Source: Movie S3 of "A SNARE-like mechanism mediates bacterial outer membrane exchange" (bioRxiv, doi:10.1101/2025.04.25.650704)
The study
Myxococcus xanthus is a rod-shaped social bacterium whose cells can swap outer-membrane proteins and lipids with related neighbours, using the surface proteins TraA and TraB. The authors use cryo-electron microscopy, photobleaching and single-particle tracking to study how this exchange works.

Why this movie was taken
It is part of the measurements of how a protein behaves in the outer membrane of isolated cells, away from cell-cell contacts. Cells on a 1.5% agar pad express SSOM-PAmCherry, a photoactivatable red fluorescent protein carrying a lipoprotein signal that places it in the outer membrane. A brief 405-nm pulse switches on a few molecules at random; a 561-nm laser in TIRF mode then images them near the coverslip. Single greyscale channel, one panel; bright signal is activated PAmCherry. Recorded at 67 Hz (15 ms per frame), 100 frames, about 1.5 s in all, played in real time. No scale bar or clock is visible; the camera's effective pixel size is 160 nm. A companion movie shows an inner-membrane version.

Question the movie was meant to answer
How, if at all, do single particles of this outer-membrane protein move within a cell, and how fast?

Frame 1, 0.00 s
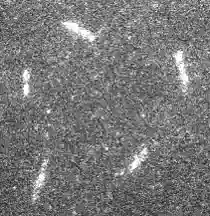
Five Myxococcus rods lie apart on the agar, none visibly touching another, so any movement of the outer-membrane reporter here should reflect behaviour within one cell's envelope rather than TraA/TraB-mediated exchange. The reporter, SSOM-PAmCherry, is a lipoprotein: in Gram-negative bacteria such proteins are exported across the inner membrane, given lipid tails and generally carried by the Lol machinery to the outer membrane. There the tails anchor the protein in one leaflet, probably the periplasmic one. In other bacteria many outer-membrane β-barrels are tightly confined by crowding and by stiff lipopolysaccharide, whereas a lipid-anchored protein might slide more freely. Mobility matters because cargo must reach a contact site before it can be shared.

The reporter now marks most of the visible length of each rod. The signal is patchy: the shortest rod has two bright regions separated by a dimmer waist, which could be two groups of molecules or, less certainly, a division site. The signal is too dense to resolve single particles, probably because many molecules are still active, with some possible autofluorescence. As activated molecules bleach, individual ones should become traceable; this single frame cannot yet tell whether they are mobile or fixed.

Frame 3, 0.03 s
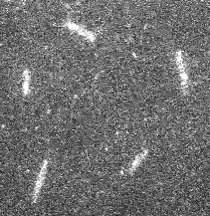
The five rods stay in place, as expected: Myxococcus glides at only a few micrometres per minute, or nanometres in 30 ms. Any rearrangement of SSOM-PAmCherry on this timescale would therefore have to occur within the envelope. The reporter's patches do vary between exposures, but no particle can be followed, so this could be photon noise or blinking as easily as diffusion. A lipoprotein diffusing at about 0.1 µm²/s would typically move only about 0.1 µm here, less than one camera pixel, so the lack of visible travel does not show that it is fixed.

In the shortest rod, the dim waist has partly filled in. This weakens the division-site idea, since a constriction would not change in 30 ms. A spot just beyond the pole of one rod holds its position in all three exposures. It could be reporter at the pole, a shed vesicle or material on the glass; a similar steady spot away from any cell makes the last plausible.

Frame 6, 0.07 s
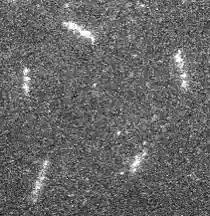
The activated SSOM-PAmCherry in the shortest rod seems to be thinning out. Its nearly continuous signal holds for one more exposure, then opens near mid-cell, and finally shows three dimmer patches. Irreversible bleaching of PAmCherry under the 561-nm laser probably explains this best, as loss of scattered emitters leaves gaps in the envelope signal. Blinking or diffusion could contribute. The mid-cell gap has returned near its earlier place, so a division site is less excluded than I suggested, but a constriction would not explain the new second gap.

In the rod farthest from this cell, a bright patch stays put for three exposures and then fades as signal strengthens elsewhere. That could be bleaching or a change in overlapping molecules; no particle can be traced between the sites. Spots away from the cells also flicker without moving, so changing brightness alone is not evidence of mobility. The diffusion question remains open.

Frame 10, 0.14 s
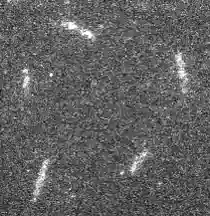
SSOM-PAmCherry still fills most of each rod's outline as a crowd of overlapping emitters, and its fine pattern changes with nearly every 15 ms exposure. In the rod farthest from the shortest one, a gap in the reporter closes within one exposure, and the end beyond it later dims. Myxococcus rods are typically several micrometres long, so that gap probably spans several hundred nanometres. Filling it by diffusion in 15 ms would need several µm²/s, unusually fast for an outer-membrane lipoprotein. Blinking and photon noise are likelier. The shortest rod's gaps also close and reopen, so I overstated irreversible bleaching as their cause.

One part of the crowd does hold still. A patch near mid-cell of that same farthest rod stands out in every exposure from 0.06 to 0.14 s and stays within about 0.3 µm. It is a first candidate for slowly moving lipoprotein, although it sits on its neighbours' signal. The spot beyond one cell's pole also keeps its place, showing that an isolated, immobile emitter can be followed at this speed. Another spot brightens in place away from the shortest rod over the last two exposures, probably on the glass.

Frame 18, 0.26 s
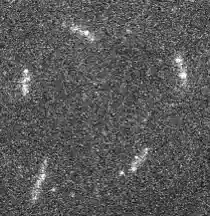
The rod nearest the shortest one is losing activated SSOM-PAmCherry: its signal falls by about 40% between 0.18 and 0.26 s, most at the end nearer the shortest rod. The loss equals four or five times the light of the steady spot beyond another cell's pole, so several molecules have gone dark together. Bleaching is probable, though the fall is still too brief to separate from blinking.

In the rod farthest from the shortest one, the reporter sharpens into two patches. The one near mid-cell has now kept its place to about 0.3 µm for 0.2 s, and the one near a pole has done so for about 60 ms. A molecule diffusing at 1 µm²/s would typically travel about 0.6 µm along the cell in 0.2 s, and one at 0.1 µm²/s about 0.2 µm, so the mid-cell patch behaves like slow or confined lipoprotein. Each patch could still be several molecules.

The isolated spot beside the shortest rod loses more than half its brightness within one exposure and is gone about 0.1 s later. Blinking, or partial loss from the TIRF field before it finally goes dark, would fit. The spot beyond another cell's pole remains fixed.

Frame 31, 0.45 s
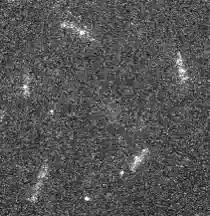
Compact patches of SSOM-PAmCherry are now staying put inside three rods, the clearest sign so far of slow movement in the outer membrane. In the rod nearest the shortest one, a patch just past mid-cell emerges as the crowd thins and holds its place to within about 0.2 µm from 0.30 to 0.45 s, at close to the brightness of the steady spot beyond another cell's pole, as one molecule might. At 1 µm²/s a molecule would typically move about 0.55 µm along the cell in that time; at 0.1 µm²/s, about 0.17 µm. For comparison, PAmCherry held only by a lipid anchor in the outer membrane of E. coli has a median of about 0.02 µm²/s [PMC7066135].

The two patches in the rod farthest from the shortest one also persist, the polar one throughout and the mid-cell one until about 0.43 s. In the shortest rod, one half flickers, recovers briefly, then fades, leaving a patch toward the other end that holds for about 0.17 s. Overlapping molecules blinking at one site could look the same.

Outside the cells, a spot near the shortest rod flickers in place, then goes dark as another lights up about 1.3 µm away; two separate emitters are likelier than one mover. The spot beyond another cell's pole remains fixed.

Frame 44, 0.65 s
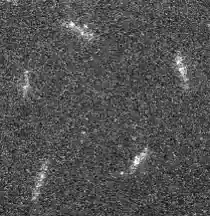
Signal from SSOM-PAmCherry spreads back along the shortest rod within two exposures, so I was too quick to call its faded half bleached: blinking, new activation or movement must supply molecules there. None of the five rods loses signal clearly over these 0.2 s, so any bleaching is slow or offset by molecules coming on.

In the rod beside the fixed polar spot, a bright mid-cell region of reporter persists throughout. One molecule diffusing at 1 µm²/s would typically travel about 0.6 µm along the cell in this time, or about 0.2 µm at 0.1 µm²/s. Persistence would fit slow or confined lipoprotein, but also a changing crowd where the envelope lies closest to the glass.

Between the cells, two spots vanish, and a new emitter lights up, nearly disappears, then returns in the same place. It is probably stuck to the glass and blinking, showing that flicker alone need not mean travel. The reporter's own mobility stays unresolved.

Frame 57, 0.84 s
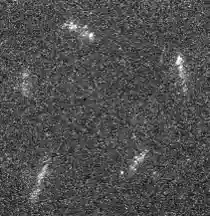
SSOM-PAmCherry now shows both near-stationary and slowly drifting patches. In the rod nearest the shortest one, a patch toward one end keeps its place to within about 0.2-0.3 µm from 0.65 to 0.84 s. A second, close to the opposite pole, persists for about 0.15 s while drifting roughly 0.25 µm toward mid-cell. One molecule at 1 µm²/s would typically move about 0.55-0.6 µm along the cell in those times, and one at 0.1 µm²/s about 0.2 µm, so both fit slow or confined lipoprotein.

In the rod farthest from the shortest one, a mid-cell patch brightens and slides about 0.3-0.4 µm toward one pole over 0.18 s. If it is one molecule, that would imply a few tenths of a µm²/s; overlapping neighbours changing brightness could mimic it. In the shortest rod the brightest reporter shifts about 1 µm toward one pole within about 0.12 s, then fades. That is so much farther than elsewhere that one molecule dimming as another lights up is likelier.

The mid-cell region I called persistent beside the fixed polar spot peaks at about 0.73 s, then loses about half its brightness, favouring a changing crowd. Isolated emitters elsewhere come and go, while the polar spot remains fixed.

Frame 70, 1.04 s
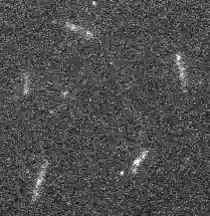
The activated SSOM-PAmCherry keeps lighting up again in regions where it had faded, which points to a changing set of molecules. In the rod nearest the shortest one, the polar patch weakens within about 30 ms, and signal is back near that pole by 0.98 s. Its other patch, toward the opposite end, dims at about 0.87 s but recovers and sits within about 0.3 µm of its earlier place through 1.04 s, so that site still fits slow or confined lipoprotein.

In the rod beside the fixed polar spot, a bright patch flares near mid-cell at about 0.88 s, and one or two exposures later the peak lies some 0.8 µm along the rod. Slow diffusion cannot cover that distance so quickly, so different molecules probably dominate in turn. In the shortest rod, reporter is concentrated in one half for about 0.1 s, then dims and partly returns.

Two spots appear in turn beside that rod, nearly a cell length apart within 30 ms. Separate emitters are likelier than one moving particle. The spot beyond another cell's pole has lasted a full second at nearly constant brightness, with no stepwise loss, and stays within about 30 nm along each axis. That would fit one unusually long-lived immobile fluorophore, although a steady contaminant is possible.

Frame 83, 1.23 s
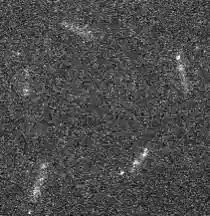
One compact patch of SSOM-PAmCherry can now be followed within the shortest rod. It brightens toward one end at about 1.06 s and stays within about 0.3 µm until 1.23 s, while the rest of the rod weakens around it. Its brightness matches the steady spot beyond another cell's pole, so it is probably one molecule. At 1 µm²/s it would typically have moved about 0.6 µm along the cell, and at 0.1 µm²/s about 0.2 µm; its small displacements fit slower diffusion or confinement near that end.

In the rod farthest from the shortest one, a patch near one pole holds the same place to about 0.2 µm throughout these 0.19 s. The rod beside the fixed polar spot carries two such patches, several micrometre-fractions apart and both steady from about 1.14 s. As the crowds thin, then, lipoprotein that stays near its starting place becomes easier to see. Different molecules could still occupy a site in turn.

The rod nearest the shortest one loses about 40% of its signal and becomes a faint, diffuse streak, probably because bleaching outpaces new activation. Outside the cells, a new emitter near the shortest rod's pole fluctuates at a fixed site. The spot beyond another rod's pole stays fixed and nearly constant.

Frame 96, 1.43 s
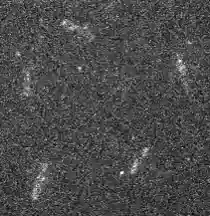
The activated SSOM-PAmCherry crowd has thinned enough for its slow and its sudden changes to look different. In the rod beside the fixed polar spot, two patches, one toward each end, hold their places to within about 0.3 µm until about 1.35 s. In the rod farthest from the shortest one, the near-pole patch also stays put until 1.32 s; in the very next exposure the peak lies about 0.6 µm nearer mid-cell, where it remains to 1.43 s. Covering 0.6 µm in 15 ms would take more than 10 µm²/s, so one lipoprotein going dark as its neighbour lights up is far likelier than a fast step.

The patch in the shortest rod spreads out and is lost by about 1.3 s. In the rod nearest it, signal stays faint and recovers only slightly in one half near 1.41 s. The rod remains at about 40% of its starting brightness, so net bleaching is still the best account.

Between the cells, an emitter lights up at about 1.30 s and stays at one site to the end of this interval, fluctuating in brightness; another near the shortest rod's pole does the same. The spot beside another rod's pole remains fixed and steady.

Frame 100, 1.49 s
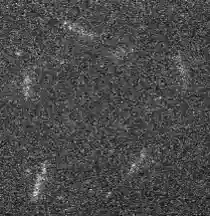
The spot that had stayed fixed beyond one rod's pole goes dark. After holding nearly constant brightness through 1.43 s, it drops to about half at 1.44 s and to background by about 1.46 s. A loss this abrupt, with the half-bright exposure probably catching it midway, is what one fluorophore bleaching or switching off would give; a large vesicle holding many molecules should fade in several steps. It therefore serves as an example of a single immobile emitter beside the crowded rods.

Within the cells, SSOM-PAmCherry remains a sparser, changing crowd. In the rod nearest the shortest one, a compact patch holds its place to 1.46 s, peaks about 0.6 µm nearer mid-cell at 1.47 s, then gives way to a faint streak. A molecule at 1 µm²/s would typically move only about 0.17 µm along the cell in that one exposure, so different molecules dominating in turn explains it better. The patch nearer mid-cell in the farthest rod is lost after 1.44 s as that rod's signal nearly halves, probably through bleaching or blinking.

The emitter between the rods also goes dark, between 1.46 and 1.47 s, while the one near the shortest rod's pole is still lit in the last frame.

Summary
SSOM-PAmCherry is a lipoprotein reporter that should be anchored by its lipid tails in the outer membrane. Five separate Myxococcus rods, about 4.5-7 µm long if each movie pixel is one 160 nm camera pixel, carry it along most of their length, so the movie concerns behaviour within single envelopes, not TraA/TraB exchange. The rods do not visibly move over 1.5 s.

At 0.00 s the activated molecules form a dense, patchy crowd: each rod carries roughly ten to eighteen times the light of one isolated emitter, some of it possibly autofluorescence. From 0.00 to 1.49 s every rod dims, to about 40% in the rod nearest the shortest one, 50% in the farthest and 60-65% in the least affected. A spot beyond one pole keeps its brightness until 1.43 s, so the dimming is real and is probably net PAmCherry bleaching.

As the crowds thin, compact patches can be followed for 0.1-0.3 s in several rods: 0.30-0.45 and 0.65-0.84 s in the rod nearest the shortest one, 1.06-1.23 s in the shortest rod, 1.04-1.32 s near a pole of the farthest rod. Some are about as bright as one isolated emitter and are probably single molecules. Regions also light up again after fading, so blinking and new activation continue throughout.

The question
The movie gives a partial answer: most of the reporter that can be followed moves slowly, staying within about 0.2-0.3 µm for 0.1-0.3 s, where a molecule at 1 µm²/s would usually have travelled 0.45-0.8 µm. Across the five rods, patches do not broaden measurably over 60 ms, which argues against typical diffusion above about 0.2-0.3 µm²/s. The followed patches mostly fit 0-0.1 µm²/s, with a few drifting faster (0.3-0.4 µm in 0.18 s at 0.65-0.82 s). These patches were chosen because they last, which favours slow ones, and molecules still overlap, so this is a range and not a measured coefficient; slow diffusion and confinement cannot be separated. In the companion inner-membrane movie, patches do tend to broaden over the same lags, suggesting faster movement there, though that estimate is noisy. In E. coli, PAmCherry held only by a lipid anchor in the outer membrane has a median near 0.02 µm²/s [PMC7066135].

Sudden shifts of 0.6 µm in one exposure (1.33 and 1.47 s) are far better explained by one molecule going dark as another lights up. At about 0.05 µm²/s, crossing half a rod would take a minute or two and a whole rod several minutes. That fits the roughly 4 min a transferred outer-membrane reporter took to spread from half of a recipient cell to all of it [PMC3721248]. Slow sliding could therefore limit how fast cargo reaches a contact.

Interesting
1. A spot more than 1 µm beyond one rod's pole stays within about 30 nm along each axis at nearly constant brightness until 1.43 s, then is lost within about two exposures. That is how one immobile fluorophore behaves. It could sit on the glass or in a shed vesicle or tube; Myxococcus leaves reporter-bearing outer-membrane vesicles and tubes in its slime trails [PMC3721248]. I am fairly confident it is a single emitter, with low confidence in where it sits. A membrane or slime stain would test it.

2. Brief emitters appear away from cells throughout (0.14, 0.65, 1.04 s). Shed outer-membrane reporter is tempting, but such spots are about equally common in the inner-membrane companion movie, so most are probably background on the glass or pad. Cells without the reporter, and pads without the 405-nm pulse, would settle it.

3. The shortest rod has a dim waist at 0.00 s that fills and returns by 0.07 s. Averaged over the whole recording, no clear mid-cell dip remains, so a chance gap between molecules is likelier than a division site. Confidence is moderate; imaging with a division marker such as FtsZ would test it.

